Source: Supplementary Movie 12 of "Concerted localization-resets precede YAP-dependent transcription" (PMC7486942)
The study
The authors tag native genes by CRISPR in cultured human cells, mostly the non-transformed breast epithelial line MCF10A, to follow live where YAP is in the cell and when its target genes are transcribed.

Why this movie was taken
It tests how target gene transcription behaves when cells receive thapsigargin (1 µM in the methods), a drug used here to release intracellular calcium. The MCF10A cells carry 24 MS2 repeats in the 3′ UTR of a YAP target gene, ANKRD1 or AREG; the text cites this movie for both, and the frames seen do not say which gene is shown, or whether both are. Grey signal is MCP-mNeon with a nuclear localization signal: it fills the nuclei and binds MS2 RNA, so a sharp bright spot inside a nucleus marks a site of active transcription. Its level varies between cells. A red border and the words "Thapsigargin added" mark treatment. The meaning of the purple circle is not stated. No clock or scale bar is visible in the frames seen; frame interval unknown.

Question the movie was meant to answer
Does transcription of the tagged gene change after thapsigargin, and if so, how and when?

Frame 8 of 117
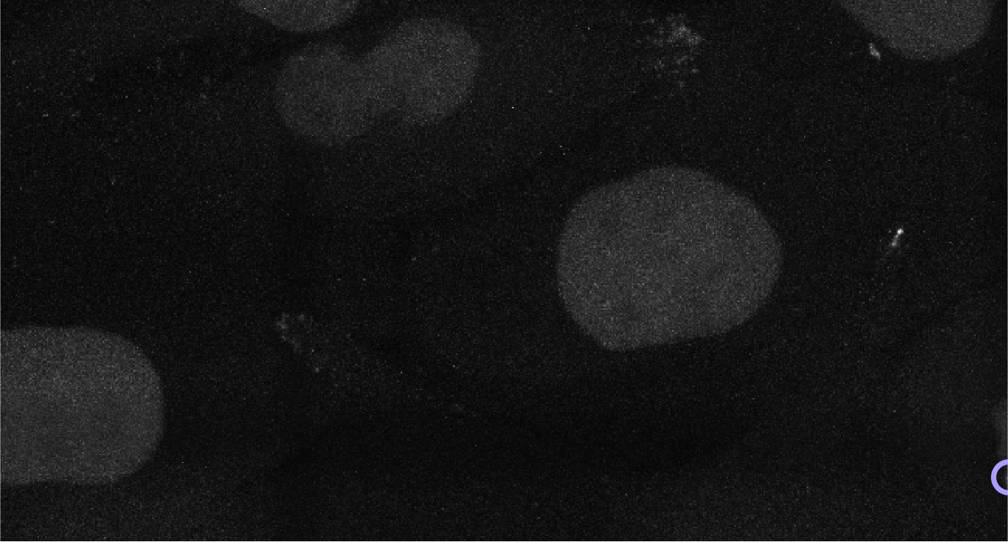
These are MCF10A breast epithelial cells, in which YAP shuttles between cytoplasm and nucleus. In the nucleus it works with TEAD factors on DNA to drive genes such as ANKRD1 and AREG. The opening title, "ANKRD1 + TG", says that ANKRD1 is the gene followed here. It carries 24 MS2 repeats in its 3′ UTR, so each nascent transcript folds into hairpins that bind MCP-mNeon once polymerase has passed near the gene's end. Several transcripts at one locus would gather enough MCP to stand out from the free nuclear pool. YAP itself is not visible, so the readout is gene output alone.

Thapsigargin blocks SERCA, the pump that returns calcium to the endoplasmic reticulum, so stored calcium leaks into the cytosol. In glioblastoma cells, raised calcium restrains YAP through actin, PKC beta II and the Hippo kinases Lats1/2 (PMC8275986); the experiment asks whether, and in which direction, transcription moves here.

The treatment mark is absent, so this is the baseline. MCP fills the nuclei smoothly at somewhat different levels. The two-lobed nucleus has one tiny point at its left margin, which would have to persist to count as a transcription site; a circle at the border sits on a mostly hidden nucleus. The bright specks between nuclei lie outside the nuclear pool, so they are not transcription sites; they may be vesicles or MCP aggregates. The two-lobed shape may be one nucleus or two touching.

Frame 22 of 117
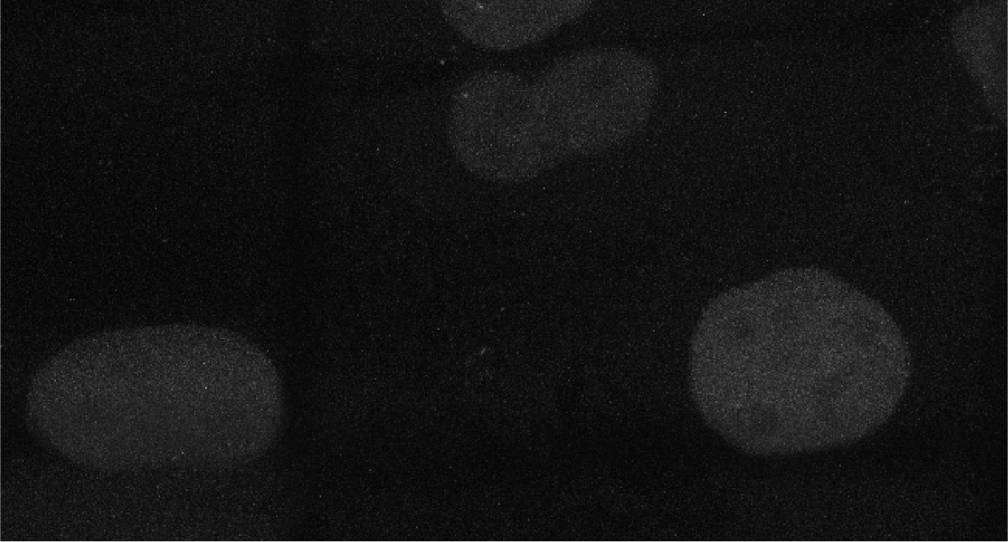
ANKRD1 is already firing now and then before the drug, weakly and in several cells. In the large round nucleus a faint point low on the left side, circled once, comes back near the same nuclear position in several frames, as expected for one locus bursting briefly. The two-lobed nucleus gains a sharper point at its left margin in the last two frames. Two nuclei cut off by the field's border also carry circled spots: one just above the two-lobed nucleus for two frames, and one leaving at upper right, where cytoplasmic specks next to the nuclear edge make the call less certain. The circle thus probably marks candidate transcription sites. The elongated nucleus shows only isolated grains that change place, probably noise. The baseline is therefore low, sporadic activity rather than silence.

The cells are probably migrating: the nuclei all shift the same way but by different amounts, which stage drift alone would not explain. The two lobes travel together, favouring one lobed nucleus or a binucleate cell over two touching neighbours. Darker patches in the round nucleus are probably nucleoli, where MCP is sparse.

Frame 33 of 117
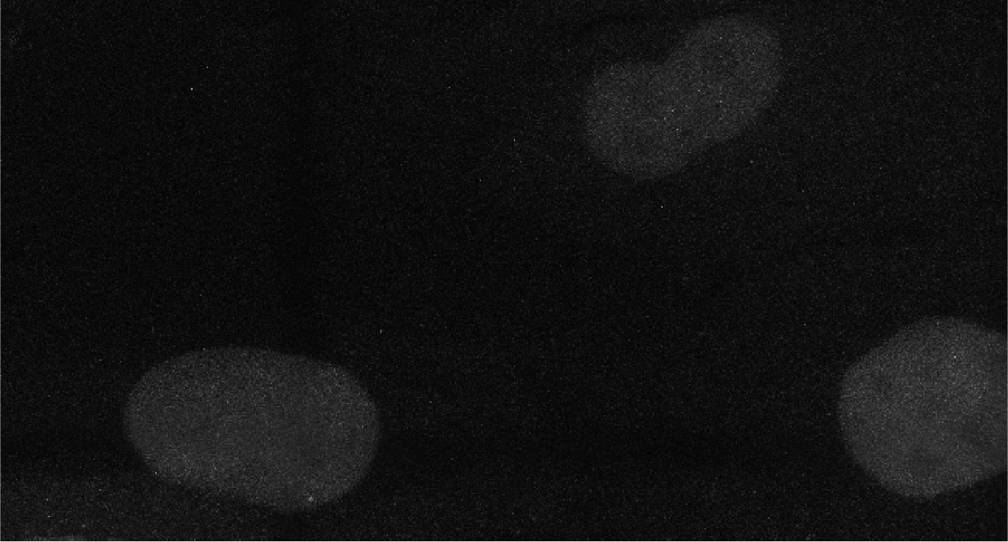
Still untreated, ANKRD1 keeps firing weakly and in bursts. The two-lobed nucleus is the steadiest: its left-margin site is distinct in most frames, without a circle, then is gone in the last one. Such repeated return to one place fits a locus that the promoter switches on often. The round nucleus lights its low left point twice more, circled once, early in the interval. The elongated nucleus ends with a bright point at its lower edge, faintly present one frame earlier; this could be a few nascent transcripts gathering at a third active locus.

The nuclei keep travelling in the same general direction, yet they move apart as the elongated nucleus tilts and drops and the two-lobed one rises, which supports migration. Between the last two frames, however, all three jump three to six times their usual step and their MCP pools brighten by about a fifth. Recording was probably paused or refocused there, so the loss of one site and the sharpening of another in this last frame may partly be focus. The lobes still move as a unit. Because cells are leaving the field and a brighter object, probably another nucleus, skirts the bottom border, any later drug response must be compared within the same nucleus.

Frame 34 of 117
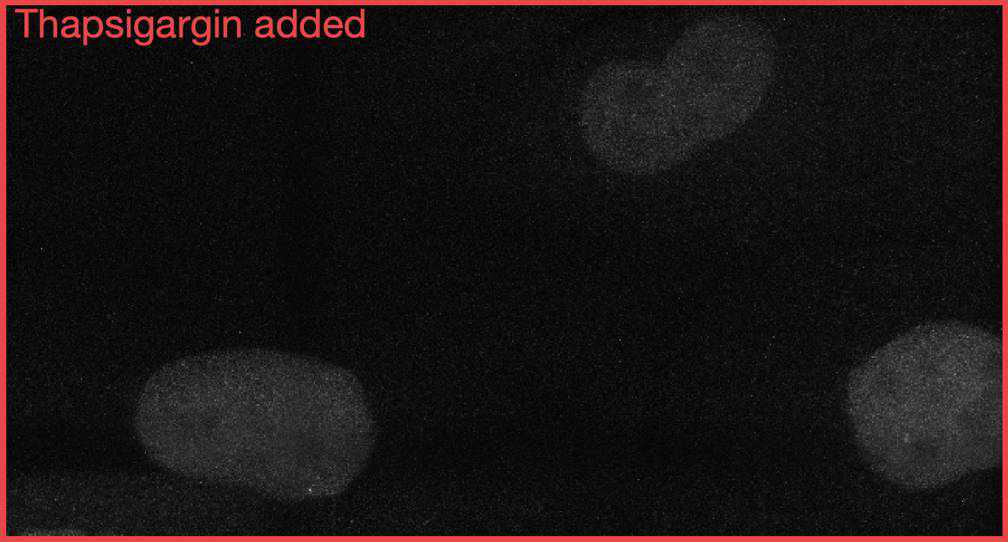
Thapsigargin is now in the medium, so SERCA block should be letting stored calcium build up in the cytosol, but ANKRD1 shows no clear response in this first treated frame. A rapid response is not expected here: any calcium signal would have to pass through YAP control, and new transcripts become visible only after polymerase reaches the 3′ MS2 repeats.

The bright point at the lower edge of the elongated nucleus has held its position relative to the nuclear outline, making a weakly firing locus more likely than noise. It preceded the drug mark, but only by a frame that followed a probable pause, so it is thin evidence for a stable baseline. The small point low in the round nucleus lies where that nucleus fired sporadically before, so it is probably the same locus switching on again. The two-lobed nucleus, the steadiest before, is silent.

The elongated nucleus loses about a seventh of its projected area while its MCP becomes brighter by the same proportion, and the round one shortens too; the two-lobed nucleus does not shrink. Calcium-driven actomyosin contraction could compress nuclei, but a response in only some cells also fits a focus or tilt change during drug addition. Only continued shrinkage would favour the former.

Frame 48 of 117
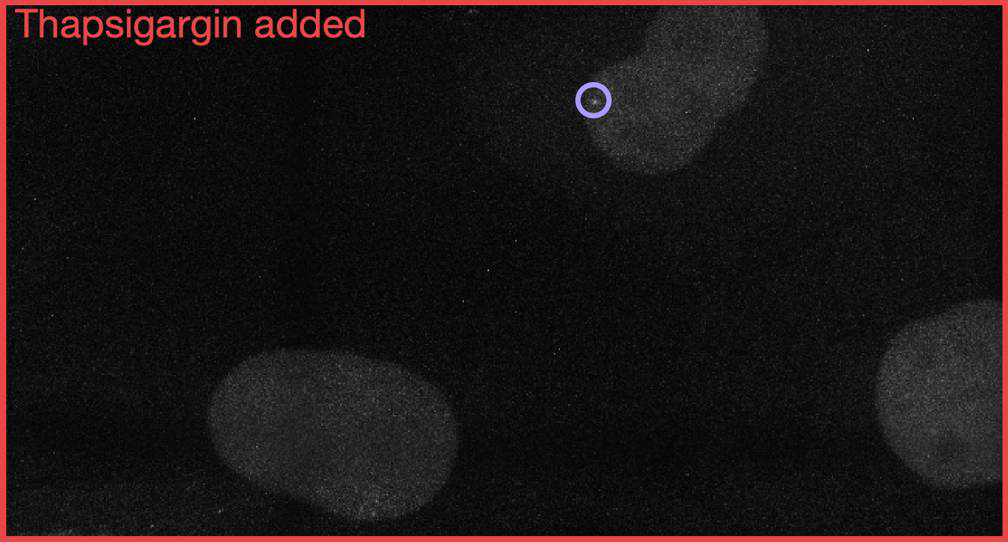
ANKRD1 now fires in all three main nuclei, and far more steadily than before the drug. The elongated nucleus responds most: its lower-edge site is present in every frame and strengthens, reaching roughly twice its pre-drug contrast one frame before the end, as if polymerases were loading faster than transcripts were being released. The round nucleus keeps its low site in almost every frame until it is no longer distinct in the last one. The two-lobed nucleus stays silent for the first half, then its left-margin site returns and persists, sharpest near the end.

Each site lies where that nucleus had fired before treatment, so the change is mainly more continuous and, in the elongated cell, brighter output from loci that were already active. This fits calcium release raising transcriptional input, perhaps through YAP and TEAD, although YAP is not visible and the delays differ between cells. The circle comes and goes while spots persist, so its absence does not mean silence.

The elongated nucleus regains its earlier size within a few frames, which weakens sustained contraction and favours a focus shift or a brief compression.

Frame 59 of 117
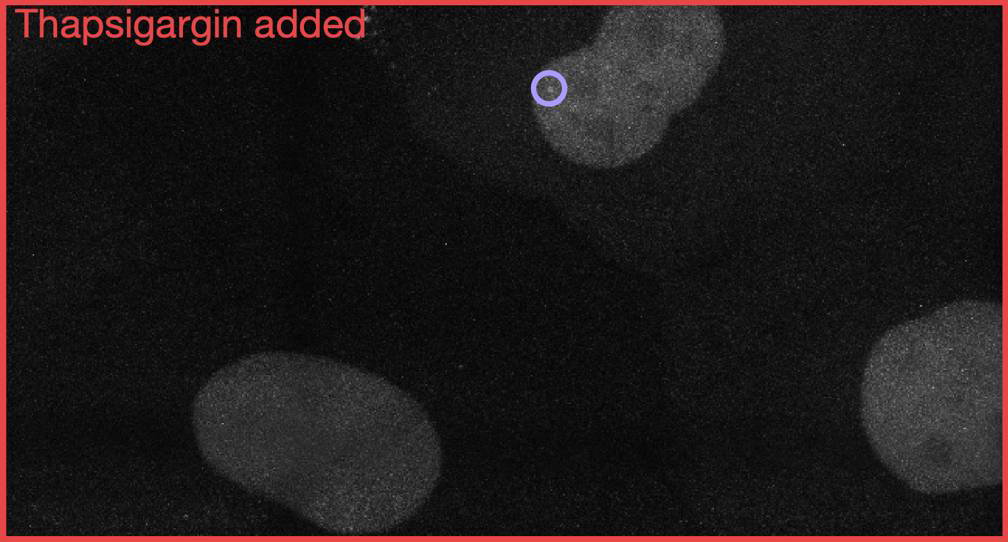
ANKRD1 firing continues, and for two frames near the end, as at the start, all three nuclei hold a marked site at once. The two-lobed nucleus is now the steadiest: its left-margin site stays throughout, clearest midway and softer at the end. Such persistence fits a locus reloading polymerase over an extended burst, with the late fading reflecting fewer nascent transcripts or a focus shift. The elongated nucleus begins with a bright lower-edge site, falls silent for a few frames, then refires more weakly until it is barely visible. The round nucleus fires at the start, pauses, and refires at the same low position for four frames before going quiet. Activity after thapsigargin is thus sustained in one cell and broken by pauses in the others, which fits calcium-driven induction of a gene that still bursts.

The MCP pool also brightens, most in the two-lobed nucleus and least in the elongated one. A faint cell body emerges around the two-lobed nucleus, so that cell's whole MCP signal probably rose through reporter accumulation, thickening or focus. The pool is not a readout of gene activity, and its rise makes weak sites harder to see.

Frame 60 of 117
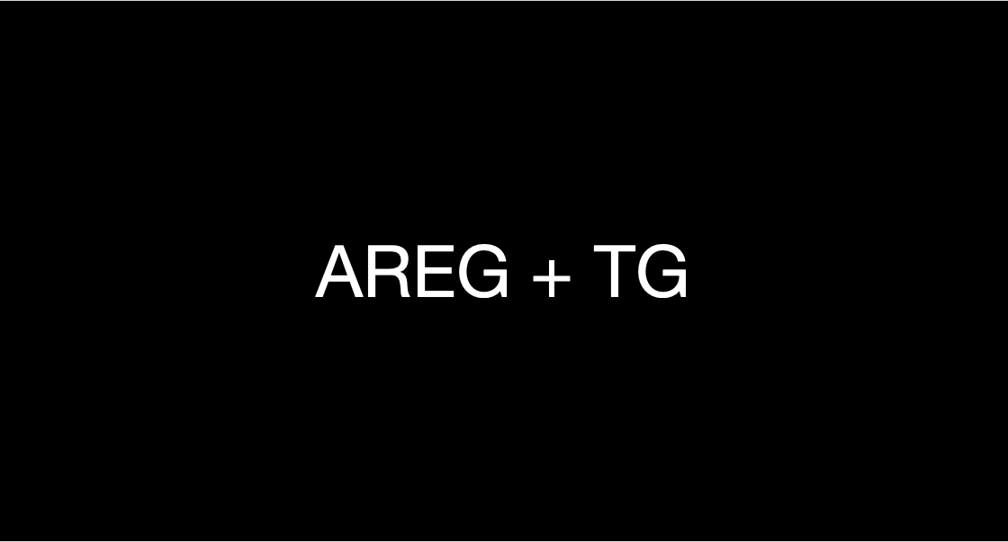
No cells are visible in this frame: a title reading "AREG + TG" ends the ANKRD1 sequence and introduces AREG-tagged cells given thapsigargin. The ANKRD1 record stops with one site still clear in the two-lobed nucleus, after all three cells had fired more often than before the drug; whether that would have lasted is unknown.

AREG encodes amphiregulin, a secreted EGFR ligand that in cervical cancer cells forms a positive loop with YAP (PMC4644376), whereas ANKRD1 encodes an intracellular protein. If calcium release acts through YAP and TEAD, both genes could respond in the same direction, though their timing may differ with promoter, gene length and other inputs. A change in only one would point to gene-specific control. Any new nuclei need their own untreated baseline, since spots and MCP levels cannot be carried over from the earlier cells.

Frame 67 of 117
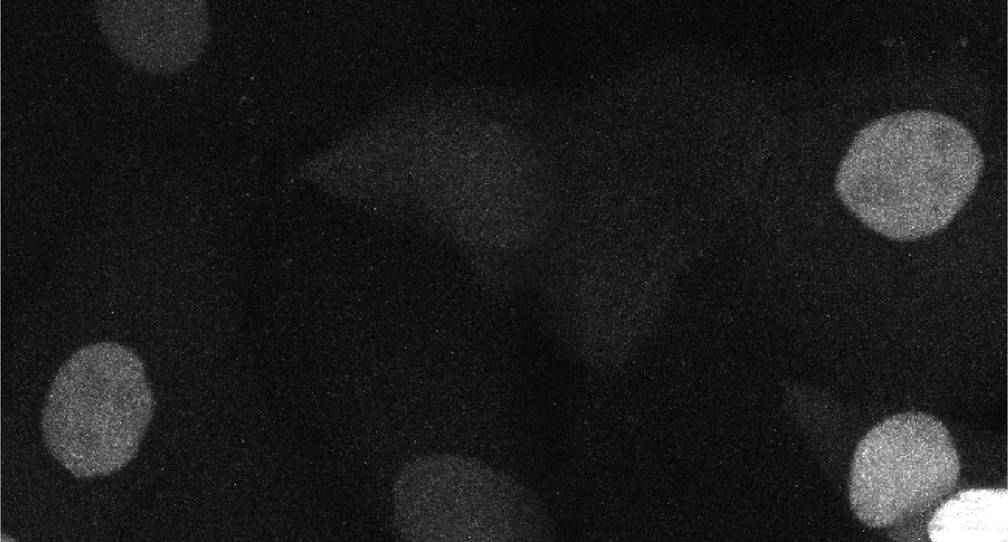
The AREG-tagged cells are now in view, with no treatment mark, so this is their own pre-drug baseline, and the gene appears silent or firing below detection. The two right-hand nuclei and the oval nucleus at the left hold smooth MCP without a clear transcription site. A tiny bright grain near the lower edge of the upper-right nucleus is no bigger than the surrounding noise and would have to persist in place to count.

These cells differ widely in reporter level, which probably reflects uneven MCP-mNeon expression rather than AREG activity. The saturated nucleus in the lower corner could hide a site completely, whereas the dimmest nuclei may have too little MCP to label one well. The faint, pointed shapes in the centre are probably spread cell bodies with weak cytoplasmic MCP or autofluorescence; they show no distinct nucleus, so they cannot report transcription. The moderately bright nuclei are the best ones to follow through treatment.

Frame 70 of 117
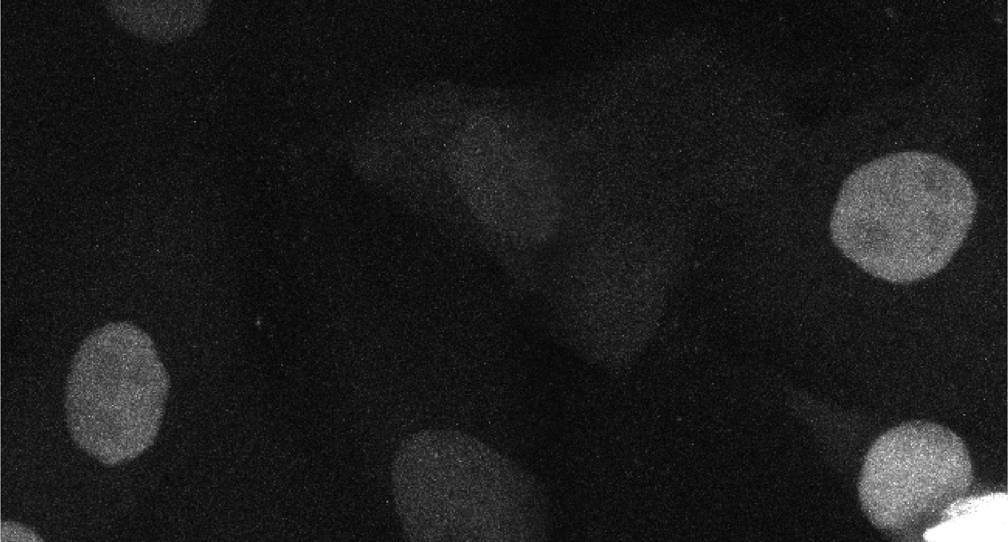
The AREG gene stays mostly silent before the drug, with one possible brief exception. Bright grains appear in a circled spot at the lower edge of the left oval nucleus one frame after the last note, and are gone in the next. This could be a short burst, with the nascent transcripts released or the locus leaving focus. But the grains sit on or just outside the nuclear border, so MCP aggregates in the cytoplasm are equally possible. The grain I noted in the upper-right nucleus did not persist and was probably noise, while that nucleus keeps its darker, probably nucleolar, patches.

I said the central cells showed no distinct nucleus; one now shows a faint oval nucleus, dimly labelled because that cell probably makes little MCP. Its pointed edge draws back toward it, as in a retracting protrusion. The left nucleus narrows and rises while the upper-right one descends, so these cells move independently and stage drift alone cannot explain it.

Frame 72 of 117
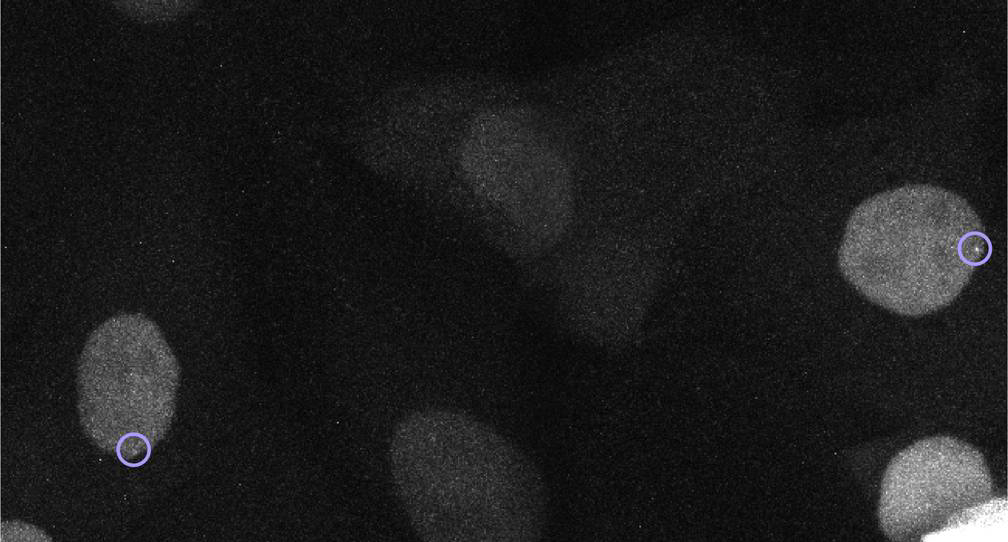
The AREG gene now appears to fire in two cells, and perhaps a third, before any drug, as no treatment mark is present. The upper-right nucleus gains a sharp, circled point inside its right margin, brighter than the grains around it and absent one frame earlier. It is probably several nascent transcripts gathering MCP at one locus, though a single frame cannot prove it. In the left oval nucleus, a weaker circled point returns at the lower edge, where one appeared briefly before. Return to the same nuclear position after a gap makes an intermittently bursting locus likelier than the cytoplasmic aggregate I allowed. The dim lower central nucleus shows a faint uncircled point near its upper left, clearest one frame ago and now fading, in the same nuclear position where a fainter one stood before; this could be a short weak burst. AREG's baseline is thus sporadic rather than silent, so drug induction would need to show as more frequent or longer bursts.

The lower-right cell shortens its faint pointed extension as its nucleus moves away, which fits a trailing process retracting. The upper central nucleus stands out better, probably through focus or MCP import.

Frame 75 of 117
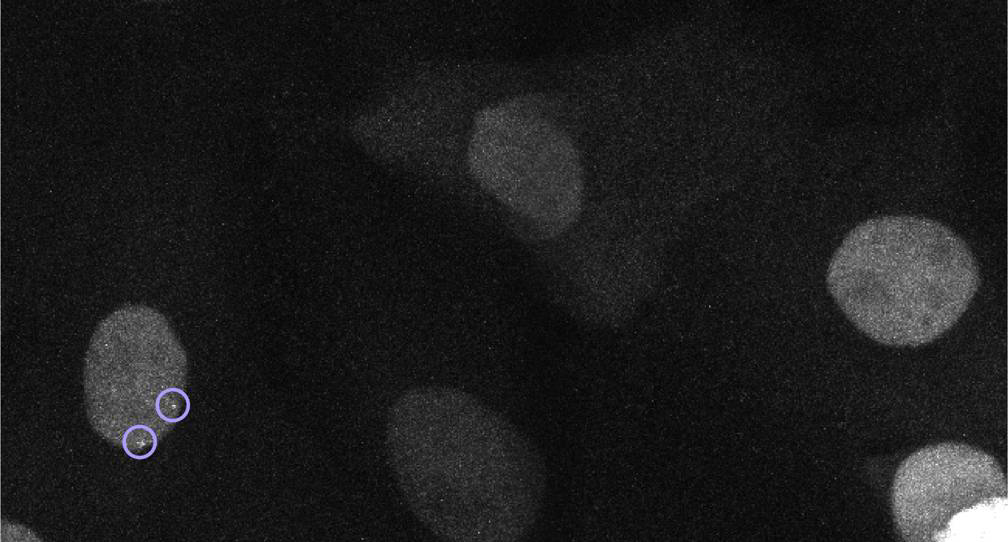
The left oval nucleus now probably fires AREG from two loci, still before any drug. Its lower-edge site drops out for one frame, then returns at the same nuclear position and is brighter at the end, which strengthens the case for a bursting locus over a cytoplasmic aggregate. A second point appears at the lower right margin only in the last frame. If it persists, it could be the other tagged allele, bursting on its own schedule; for now noise is possible. Two alleles switching on close together could reflect a shared input in that cell, such as raised YAP/TEAD activity, or simple coincidence.

The upper-right nucleus loses its site within one frame and stays quiet, so that was a very short burst, a focus loss or a false call. It keeps a steady MCP pool and clear nucleolar patches while moving downward, so reporter shortage does not explain the silence. AREG's baseline therefore already differs between cells, and any thapsigargin effect must be judged against this.

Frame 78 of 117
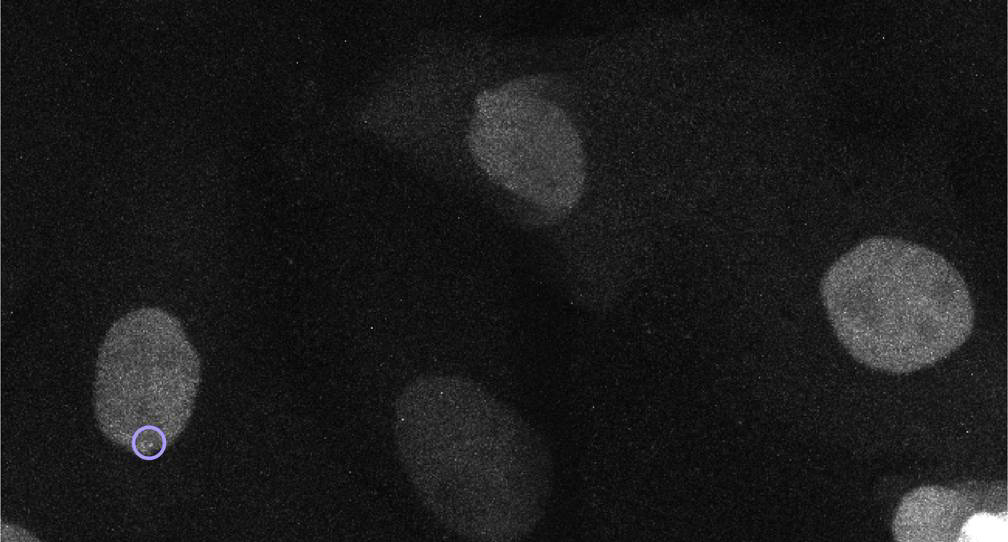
Before any drug, the left oval nucleus keeps firing AREG, probably from two loci, but the activity stays intermittent. The lower-right site that first appeared at the end of the last interval holds its nuclear position for another frame while the lower-edge site brightens, so noise is less likely and a second tagged allele more so. Both sites then vanish in the same frame, and only the lower-edge one returns, weakly. A shared dip in transcriptional input could silence two alleles together, but simultaneous loss with such quick partial recovery fits a small focus or nuclear tilt change at least as well. Single-frame gaps should therefore not be counted as true off periods.

The upper-right nucleus stays quiet as it moves downward, its nucleolar patches still clear. The lower-right nucleus shows one bright, uncircled point at its left margin for a single frame, too brief to call a burst, and is leaving the field, so its later drug response may be lost.

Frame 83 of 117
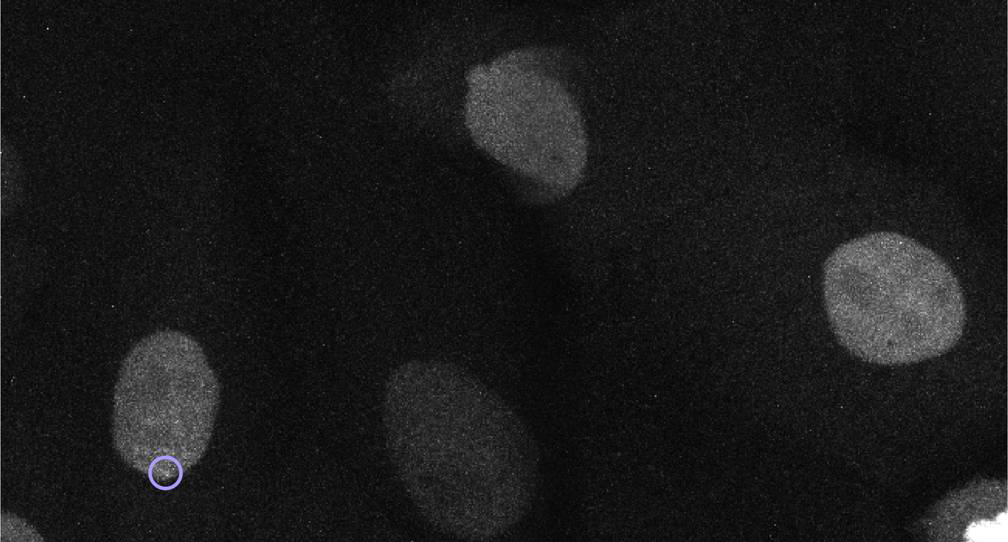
The left oval nucleus now fires AREG in its clearest burst so far, still with no treatment mark. Its lower-edge site drops out for one frame, returns at its sharpest, stays bright for two more frames and is faint by the end. Such a course fits several polymerases reaching the MS2 repeats together, then fewer nascent transcripts as finished RNA is released; a focus change could add to the gap and the fading. The site keeps to the lower pole as the nucleus moves down and inward, as expected for a locus held in peripheral chromatin and less so for a free cytoplasmic aggregate.

The proposed second allele does not reappear, so it is either silent or was a false call. The right-hand and two central nuclei stay quiet, so a strong burst can arise in one cell alone without drug. The lower-right nucleus has left the field, while the upper central cell's pointed extension keeps fading as its nucleus moves up, probably a trailing process retracting.

